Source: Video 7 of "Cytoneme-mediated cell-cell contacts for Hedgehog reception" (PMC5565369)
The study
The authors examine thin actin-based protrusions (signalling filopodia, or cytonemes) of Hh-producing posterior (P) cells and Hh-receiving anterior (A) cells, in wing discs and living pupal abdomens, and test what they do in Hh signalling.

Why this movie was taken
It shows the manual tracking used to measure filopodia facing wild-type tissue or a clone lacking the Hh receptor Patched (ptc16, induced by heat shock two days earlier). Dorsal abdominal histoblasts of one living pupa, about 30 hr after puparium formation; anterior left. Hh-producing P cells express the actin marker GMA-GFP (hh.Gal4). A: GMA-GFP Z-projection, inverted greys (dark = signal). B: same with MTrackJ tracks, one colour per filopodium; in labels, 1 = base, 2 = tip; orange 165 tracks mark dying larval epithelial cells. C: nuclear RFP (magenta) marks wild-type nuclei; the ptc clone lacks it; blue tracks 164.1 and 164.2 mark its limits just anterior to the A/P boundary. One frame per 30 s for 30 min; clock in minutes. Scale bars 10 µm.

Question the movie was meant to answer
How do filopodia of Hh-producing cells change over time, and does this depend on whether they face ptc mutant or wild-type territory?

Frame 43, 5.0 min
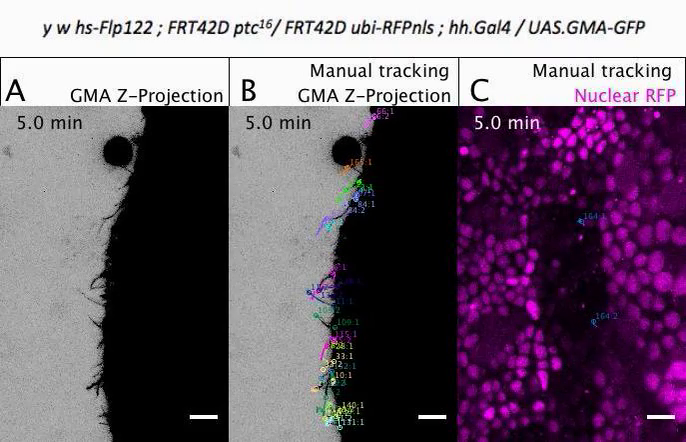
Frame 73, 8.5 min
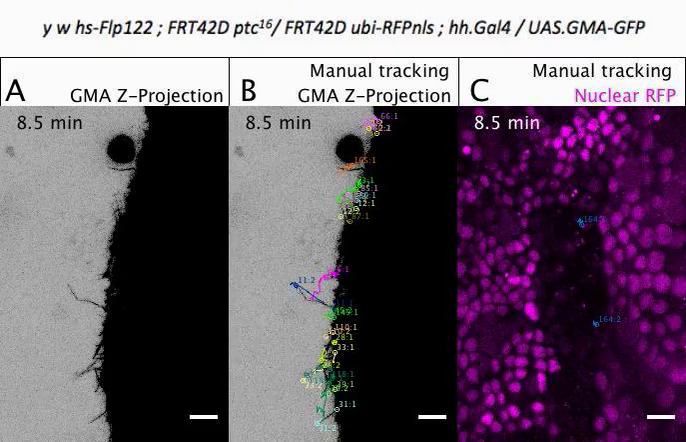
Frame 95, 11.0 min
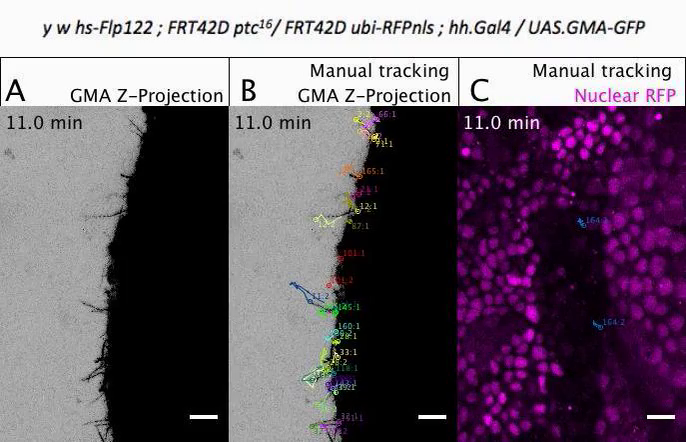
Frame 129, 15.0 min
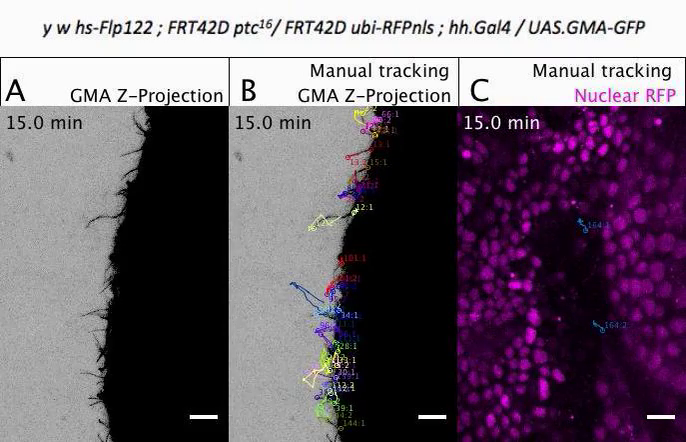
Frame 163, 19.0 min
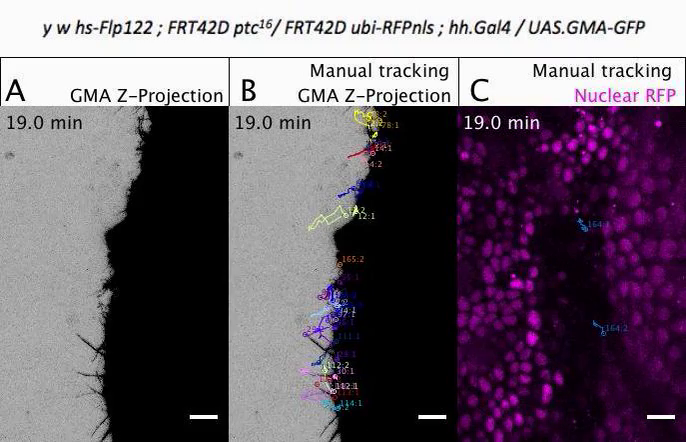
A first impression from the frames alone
The two longest filopodia stop near the first Ptc-positive nuclei beyond the clone. Seen: track 11 grows to about 18 µm and stalls as its tip overlaps the first RFP-positive nuclei beyond the clone. Track 12 reaches about 17 µm, with its tip projecting near the same anterior border, and stays there for about 4 min. Known: Ptc binds Hh on receiving cells. Guess: a P filopodium that meets no Ptc may keep searching until it touches Ptc-bearing cells, so clone width could set its maximum reach. With two cases, one at the clone's limit and one that later retracts, the match may be coincidence. Nuclear RFP also does not show where A membranes start.

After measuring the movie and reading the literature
Filopodium reach matching receptor border: probably coincidence
Of the three longest signalling filopodia that cross or skirt a patch lacking the Hedgehog receptor, only one paused over receptor-bearing nuclei beyond it, and some filopodia facing normal tissue grew well past such nuclei, so this movie gives no support for the receptor setting their reach.

The tests that would settle this, clones of several widths, neutral clones and a membrane or Patched marker, cannot be run: there is one clone in one pupa. What follows concerns three filopodia and says nothing about cause.

Posterior cells of the pupal abdomen send actin filopodia into anterior tissue. The first reader proposed that the two longest, facing a clone without the Hedgehog receptor Patched, stop near the first Patched-positive nuclei beyond it. The premise needs correcting: by the authors' marks track 35, at 20.4 µm, is longer than either. Of the three, one paused on positive signal.

Track 11 reaches 16.9 µm at 7.5 min. Its tip first overlaps positive signal at 5.5 min, grows on for about 2 min and stays near the border until about 10 min. Track 12 peaks near 15 µm and pauses at 12-15 min with its tip 4-6 µm from any positive nucleus, although its shaft lies within about 1 µm of positive nuclei at the clone's upper edge. Track 35 comes within about 2 µm of positive signal for a single time point, then retracts.

Geometry predicts such near-matches. The border lies 7-16 µm ahead of the projected posterior front, the length of an ordinary long filopodium; Video 2 shows 13-20 µm without a clone. Turning track 11 would leave its tip within 1 µm of positive signal at 81% of angles. Only 7 of 63 clone-facing detections, roughly 2 of 10 filopodia, ended in contact. Two long filopodia facing wild-type tissue ran well past the first positive nuclei.

Three results lean the other way: track 11's pause, track 35's closeness, and a filopodium just below the clone limit at 19.5-22 min that ends just inside positive signal. Geometry explains these equally well, but the movie cannot tell the accounts apart for them. Membranes are unmarked, so tracks 12 and 35 might touch a cell whose nucleus lies about one cell diameter or less away.

The source paper compared the groups: maximum extent 8.29 µm (29 filopodia) and 8.40 µm (23), not different, and concludes that dynamics do not depend on Patched. It does not plot tip against border. Related work ties cytoneme stability to Ihog and glypicans, and Ihog's effect is independent of Patched. I judge the match a coincidence of length and clone depth, as an inference.

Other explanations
1. PTC-DEPENDENT STOPPING (about 5%). For: track 11's pause, track 35's closeness, the 19.5-22 min filopodium. Against: 11 grows on after overlap; 12 pauses about one cell diameter short (histoblasts about 4.4 µm) after passing RFP+ nuclei side-on; 35 does not pause; two wild-type-facing filopodia run past RFP+ nuclei; Emax equal. Not excluded: with membranes unmarked, 12 or 35 could touch the nearest RFP+ cell's membrane.

2. ANOTHER CONTACT CUE at the border, such as Ihog, glypicans or A cytonemes crossing the clone (about 8%). For: GRASP shows A-P cytoneme contacts across ptc clones in wing discs (Fig. 5D,E); trans Ihog and glypican levels change cytoneme stability. Against: no contact is labelled in this movie, and track 12 pauses elsewhere.

3. PROJECTION OR DETECTION ARTEFACT making the contact only apparent (about 7%). Filopodia come from a roughly 30 µm stack, nuclei from a lateral view; the projected P front lies some 12-15 µm anterior to the lateral one (by eye); faint tips may be missed, as with track 35. This weakens every reading, including mine.

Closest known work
Nearest: PMC5565369 (source, opened): same cells and clone; reach is the same facing ptc mutant or wild-type tissue. Only the tip-to-border position is left unreported, and here it shows no support for an effect.
PMC9512826 (opened in passages): length of Ihog-stabilised wing-disc cytonemes depends on distance to a facing Ihog clone below 15 µm; same geometry question, but the cue is Ihog/glypican and under overexpression.
PMC8131103 (opened in passages): Ihog stabilises cytonemes independently of Ptc and Hh; wing discs.
PMC8362982 (opened in passages): models stationary phases as an input; histoblasts and wing disc.
PMC5030081 (opened in passages): air-sac cytonemes do not extend over pk or Vang clones, nor, depending on receptor, over dlp or dally clones; other pathways.
PMC9203819 (opened in passages): FGF-FGFR binding prolongs cytoneme contacts for a membrane-tethered FGF variant; another system.

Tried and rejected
Misregistration: rejected. Repeated frames: merged. RFP threshold: two used; track 12's pause stays at least 4.1 µm away by hand trace at both, 3.7 µm by the detector. Angle and shift nulls: track 12, 28% of angles and 39% of shifts lie within 1 µm of RFP+, so its lack of contact is not unusual either. The detector uses perpendicular reach, misses track 35, counts track 12 as wild-type-facing by base row, and the linking probably joins track 11 to a successor (4.0-16.5 min), so 63 and 10 are rough. Its higher contact rate facing wild type (61% against 13% within 1 µm) only reflects where nuclei are. My first report missed track 35 and did not list the 19.5-22 min filopodium as adverse; both are now included. Not runnable: neutral clones, other clone widths, membrane marker.

